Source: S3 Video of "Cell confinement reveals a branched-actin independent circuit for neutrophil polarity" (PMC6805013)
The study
The authors use CRISPR knockouts in human neutrophil-like cells (differentiated HL-60) to ask what branched actin assembly contributes to cell polarity and movement in different mechanical environments.

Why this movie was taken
It compares Rac activity in unconfined cells of three genotypes, one per panel: wild-type (left), WAVE-null (middle; HEM1 knockout, lacking the WAVE complex, which activates Arp2/3) and ARP2-null (right; lacking functional Arp2/3, which nucleates branched actin). Cells express PakPBD-mCitrine, a biosensor for active Rac, shown in grey; it also gives some background signal in the cytosol. They sit on fibronectin-coated glass and are stimulated with uniform chemoattractant (100 nM fMLP). The clock starts at 0 s; a companion movie places the stimulus just after 0 s, but this caption does not state when it was added. Single confocal plane, in the lower half of the cell; one frame every 10 s, 0 to 200 s. Scale bar 10 µm.

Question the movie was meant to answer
How is the Rac biosensor signal distributed in each genotype over time after uniform chemoattractant, and what does cell shape do?

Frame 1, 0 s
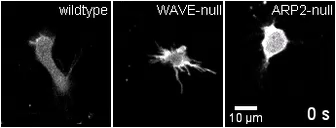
Neutrophils find bacteria by sensing formyl peptides such as fMLP. The receptor acts through Gi and PI3K to activate Rac at the plasma membrane; Rac-GTP switches on the WAVE complex, WAVE activates Arp2/3, and branched actin pushes out a broad lamellipodium. In other work on these cells, feedback through actin and membrane tension helps confine Rac to one front even when attractant is uniform. Removing WAVE or Arp2 tests whether Rac can still switch on and be focused without branched actin.

At 0 s, probably before the cells have responded, the wild-type cell is already elongated, with a weak, nearly even PakPBD signal that looks mostly cytosolic and no strong Rac-rich front; thin fibres near one end may be retraction fibres. The WAVE-null cell has a small body bristling with thin, partly branching spikes, probably filopodia built by formins or Ena/VASP from unbranched actin. The ARP2-null cell is compact, with a few tapered points and one faint trailing process; its probe surrounds a dimmer, rounded region, probably the nucleus. Its bright periphery cannot be read as high Rac activity, because a thick layer of cytosol and higher probe expression would look the same. Redistribution within each cell will be more informative than brightness between genotypes.

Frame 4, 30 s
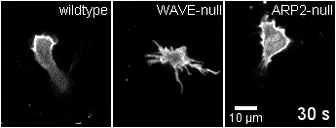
All three cells now look like they are responding to fMLP, and the wild-type and ARP2-null cells differ mainly in where active Rac collects. The wild-type cell puts out only a faint lobe at 10 s; PakPBD marks the membrane of its broader end by 20 s and most strongly at 30 s. Its mid-body dims by about 30% and its rear by over 40% between 10 and 20 s, but the cytosol next to the front hardly changes. Probe is probably moving to Rac-GTP at a forming front, with thinning or lifting adding to the rear's loss.

The ARP2-null cell loses its thick bright cytosolic layer within 10 s and gains a rim around nearly its whole edge, so Rac probably switches on without Arp2/3 but is less focused. Its footprint in this plane grows by about a third, with small blunt and pointed protrusions instead of a smooth lamellipodium.

The WAVE-null cell also dims inside, by about a quarter within 10 s, so Rac probably recruits probe there too. A rim appears on its body and several spikes brighten; three lengthen by about 2 µm.

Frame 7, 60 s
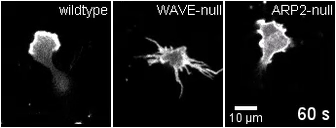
The wild-type cell consolidates one Rac-rich front and pushes it outward as a lamellipodium. Its PakPBD rim thickens into a broad crescent, while the front advances about 2 µm and widens from roughly 11 to 14 µm, with brief lobes at 50 s. Such a wide Rac zone fits Rac-GTP driving WAVE and Arp2/3 over a sheet, though folded membrane could add to its thickness. The crescent ends abruptly at the flanks, and the rear stays dim and nearly in place. The neck between them narrows, probably because the front draws material forward or myosin contracts there.

The ARP2-null cell also strengthens its rim around most of its edge, supporting Rac activation without focusing. Its footprint keeps growing, by about a tenth, as small rounded knobs form on several sides, possibly blebs or short formin-driven protrusions; it spreads without choosing a direction.

The WAVE-null cell lengthens several spikes by about 2–4 µm without widening its body much, so its unbranched actin still polymerizes. Probe brightens along spikes that were already present and at their bases on one side while the body interior dims slightly. That fits continuing recruitment by Rac-GTP, though crowded or thickening membrane could contribute.

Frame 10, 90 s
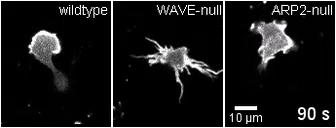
The wild-type cell keeps a single Rac-rich front, but the first burst of activity seems to be easing. Its PakPBD crescent thins, most visibly on the flank away from the strongest remaining signal, while the cytosol behind it brightens slightly. Probe is probably leaving the membrane as Rac-GTP falls from its peak, although smoothing of membrane folds would also thin the band. The front rounds up with almost no net advance, and the rear stays dim and attached.

The ARP2-null cell breaks its nearly continuous rim into patches, strong at several corners and weaker along one side, while its footprint grows by about another tenth. The cytosol is still about a fifth dimmer than the nuclear region, so much of the probe is probably still at the membrane. Its knobs change shape within 10–20 s, and one becomes a separate bright spot beside the cell in this plane. Rac is therefore uneven here, but not gathered into one front.

The WAVE-null cell extends two spikes by roughly 2–3 µm without spreading its body. Probe keeps brightening along its spikes and is intense at their bases on one side, so any Rac activity is distributed among spikes, although packed membrane there would also look bright.

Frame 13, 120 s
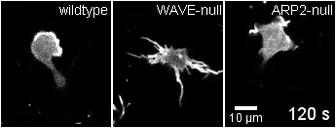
The wild-type cell narrows its Rac-active front and begins to draw in its rear. PakPBD leaves the membrane of one flank by 120 s but stays strong across the tip and opposite flank, where small lobes form. Rac-GTP is probably being lost locally while feedback sustains the remaining zone, which could start a turn. The rear shrinks and its end moves about 1.5 µm forward, consistent with myosin contraction and weakening adhesion, though lifting out of the plane could contribute.

The ARP2-null cell loses its rim along the tapered end and nearby sides, keeping its strongest signal in two knobby corners at the opposite end, plus a weaker side band. The cytosol now nearly matches the nuclear region, supporting return of probe from the membrane. Rac can therefore become regionally biased without Arp2/3, though folded membrane may exaggerate it. The separate spot at 90 s now connects to one corner, so it was probably a protrusion tip.

The WAVE-null cell extends several spikes by about 2 µm without spreading. On its brightest side, probe fades at the spike bases while the outer stretches brighten and draw together, so any Rac activity there is probably shifting outward. Bright spots over its body could be spike bases or vesicles.

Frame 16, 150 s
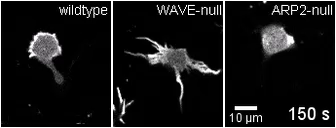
The wild-type cell restores Rac activity on the flank that had lost it, so the turn I suggested does not develop. PakPBD reappears there by 130 s, and from 140 s the opposite flank weakens, so the stronger side switches while small lobes mark both flanks. Feedback probably lets Rac-GTP shift within one broad front without spreading backward. The front does not advance, but the rear bulb shrinks and its end moves forward by another 1-2 µm, consistent with continuing contraction.

The ARP2-null cell switches its dominant site: both knobby corners fade and withdraw, partly perhaps by leaving the plane, while the weaker side band grows into one intense cap. The cell's footprint shrinks by about a third, returning to its size at 0 s. Rac can therefore concentrate locally without Arp2/3, but its position is unstable. The cap hardly protrudes as the body rounds up, and gathered membrane or cytoplasm could add to its brightness.

The WAVE-null cell lengthens several spikes by about 1-2 µm while another shortens slightly; the body still does not spread. Probe keeps fading at the spike bases on one side but stays bright farther out, where the spikes now look joined into a thick process. The spots over its body disappear.

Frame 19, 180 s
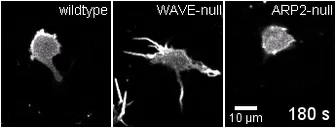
The ARP2-null cell loses its single Rac-rich cap almost as soon as it has formed one. The cap persists at 160 s, then shrinks to a small tip by 170 s as a PakPBD rim reappears along other edges, breaking into patches by 180 s. Without branched actin, Rac still switches on and gathers locally, but the dominant site does not last, perhaps because competition between sites is weak; in other work, latrunculin-treated HL-60 cells also lose winner-take-all competition between Rac sites (PMC10553818).

The wild-type cell keeps one front, which advances about 1 µm. PakPBD stays strong at the tip and on the flank that had lost it at 120 s, while the flank that was then stronger fades, so the Rac bias has reversed within this front. The tail's bulb empties and its end moves about another 1 µm forward, suggesting rear cytoplasm is being drawn in.

The WAVE-null cell loses probe from spike bases on several sides. Along one long spike the dimming spreads outward over about 20 s without visible swelling, so Rac-GTP may be falling there, or the base lifting from the plane; outer stretches of other spikes stay bright. Two spikes from a neighbouring cell lengthen about 3–4 µm, showing vigorous spike growth, presumably from unbranched actin if it shares the genotype.

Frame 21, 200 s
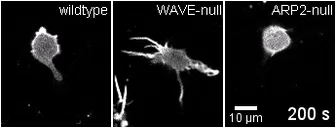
The ARP2-null cell loses its scattered Rac-rich patches and rounds up instead of building another front. At 190 s PakPBD still marks short protrusions on opposite sides; by 200 s these have faded or shrunk and the pointed corner has withdrawn. A thick, bright cytosolic layer again surrounds a dimmer, probably nuclear, region, much as at 0 s. Probe is probably returning to the cytosol as Rac-GTP falls, although rounding would also bring more cytoplasm into this plane. The earlier cap thus looks like a transient Rac site.

The wild-type cell keeps its front, with PakPBD strongest in a knob at the tip that advances about 1 µm. The rim thins on the stronger flank and recovers on the weaker one, while the tail stays dim and its end hardly moves. Polarity therefore persists while Rac shifts within the front.

The WAVE-null cell extends two spikes by about 2 µm without spreading, so its unbranched actin probably still polymerizes without forming a lamellipodium. The long spike that dimmed at its base now fades toward its tip as well and looks shorter, by retracting, losing probe or leaving the plane; spike growth is therefore not universal.

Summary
Neutrophils turn uniform fMLP into one front by focusing Rac-GTP, which acts through WAVE and Arp2/3 to build a branched-actin lamellipodium. The wild-type cell is elongated with nearly even PakPBD signal at 0 s, recruits probe to its broader end by 20-30 s, and forms a broad Rac-rich crescent by 60 s. It keeps this front to 200 s, although the stronger flank switches: one side loses probe at 120 s and regains it, then the other fades by 170-180 s. The front advances only about 3 µm in all, while its probe-poor rear narrows and draws in by about 5 µm after 80 s, probably by myosin contraction.

The ARP2-null cell gains a rim around most of its edge by 10-60 s, so Rac probably switches on without Arp2/3. It spreads by about 60% in this plane by 90 s, without one front. The rim breaks into patches by 90 s, biases toward two corners at 120 s and concentrates in one cap at 150 s, which is lost by 170-180 s. The footprint shrinks back to its starting size by 150 s, and the cell is rounded by 200 s, with no lamellipodium.

The WAVE-null cell starts spiky. Its interior dims within 10 s as probe begins to brighten its spikes, several of which lengthen, presumably by unbranched actin, without spreading a front. From 120 s probe fades from many spike bases but stays bright farther out.

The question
The movie answers this partly. In the wild-type cell, the probe moves from nearly even (0 s) to one lasting front (60-200 s), with a lamellipodium and shrinking tail. In the ARP2-null cell it forms a rim (60 s), then shifting patches and a brief cap (120-150 s), with knobby spreading, retraction and final rounding. In the WAVE-null cell it leaves the interior and builds up along many spikes rather than one front; the early dimming suggests Rac switches on, but crowded membrane prevents a firm reading. One featured cell per genotype, one plane and no membrane control limit the answer. The companion fields, described as the same experiments, place the stimulus just after 0 s. There, many wild-type cells carry PakPBD around much of their edge at about 40-120 s before it declines, so this wild-type cell's early focusing may not be typical. The movie suggests that branched actin stabilizes a single front, but cannot establish it.

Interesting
1. The two knockouts differ: the WAVE-null cell has long spikes even at 0 s, whereas the ARP2-null cell makes short knobs. In the companion fields, thin spikes are also commoner in WAVE-null than ARP2-null or wild-type cells before the stimulus, so this is probably not just one cell's quirk. Arp2/3 activated by WASP, or altered formin activity, might contribute. Confidence is moderate for the difference, low for the cause. More fields per line, rescue, and formin or WASP inhibition would test it.

2. Several WAVE-null spikes on one side draw together from about 110-130 s into a thick process with a looped tip by 180-200 s. They could be bundling or adhering, or membrane could be filling between them. I am fairly sure of the shape change, but not its cause. Volume imaging with actin and membrane markers, plus fascin depletion, could separate these.

3. Rac shifts between flanks and tip in the wild-type front and relocates more widely in the ARP2-null cell. Excitable Rac activity might persist without Arp2/3, with branched actin limiting where it wanders. In other work on HL-60 cells, Rac has local negative feedback that works with actin assembly blocked, while winner-take-all competition between sites is lost (PMC10553818). Confidence is moderate for the shifts, low for the mechanism. Faster imaging with a membrane reference and local optogenetic Rac activation would test this.

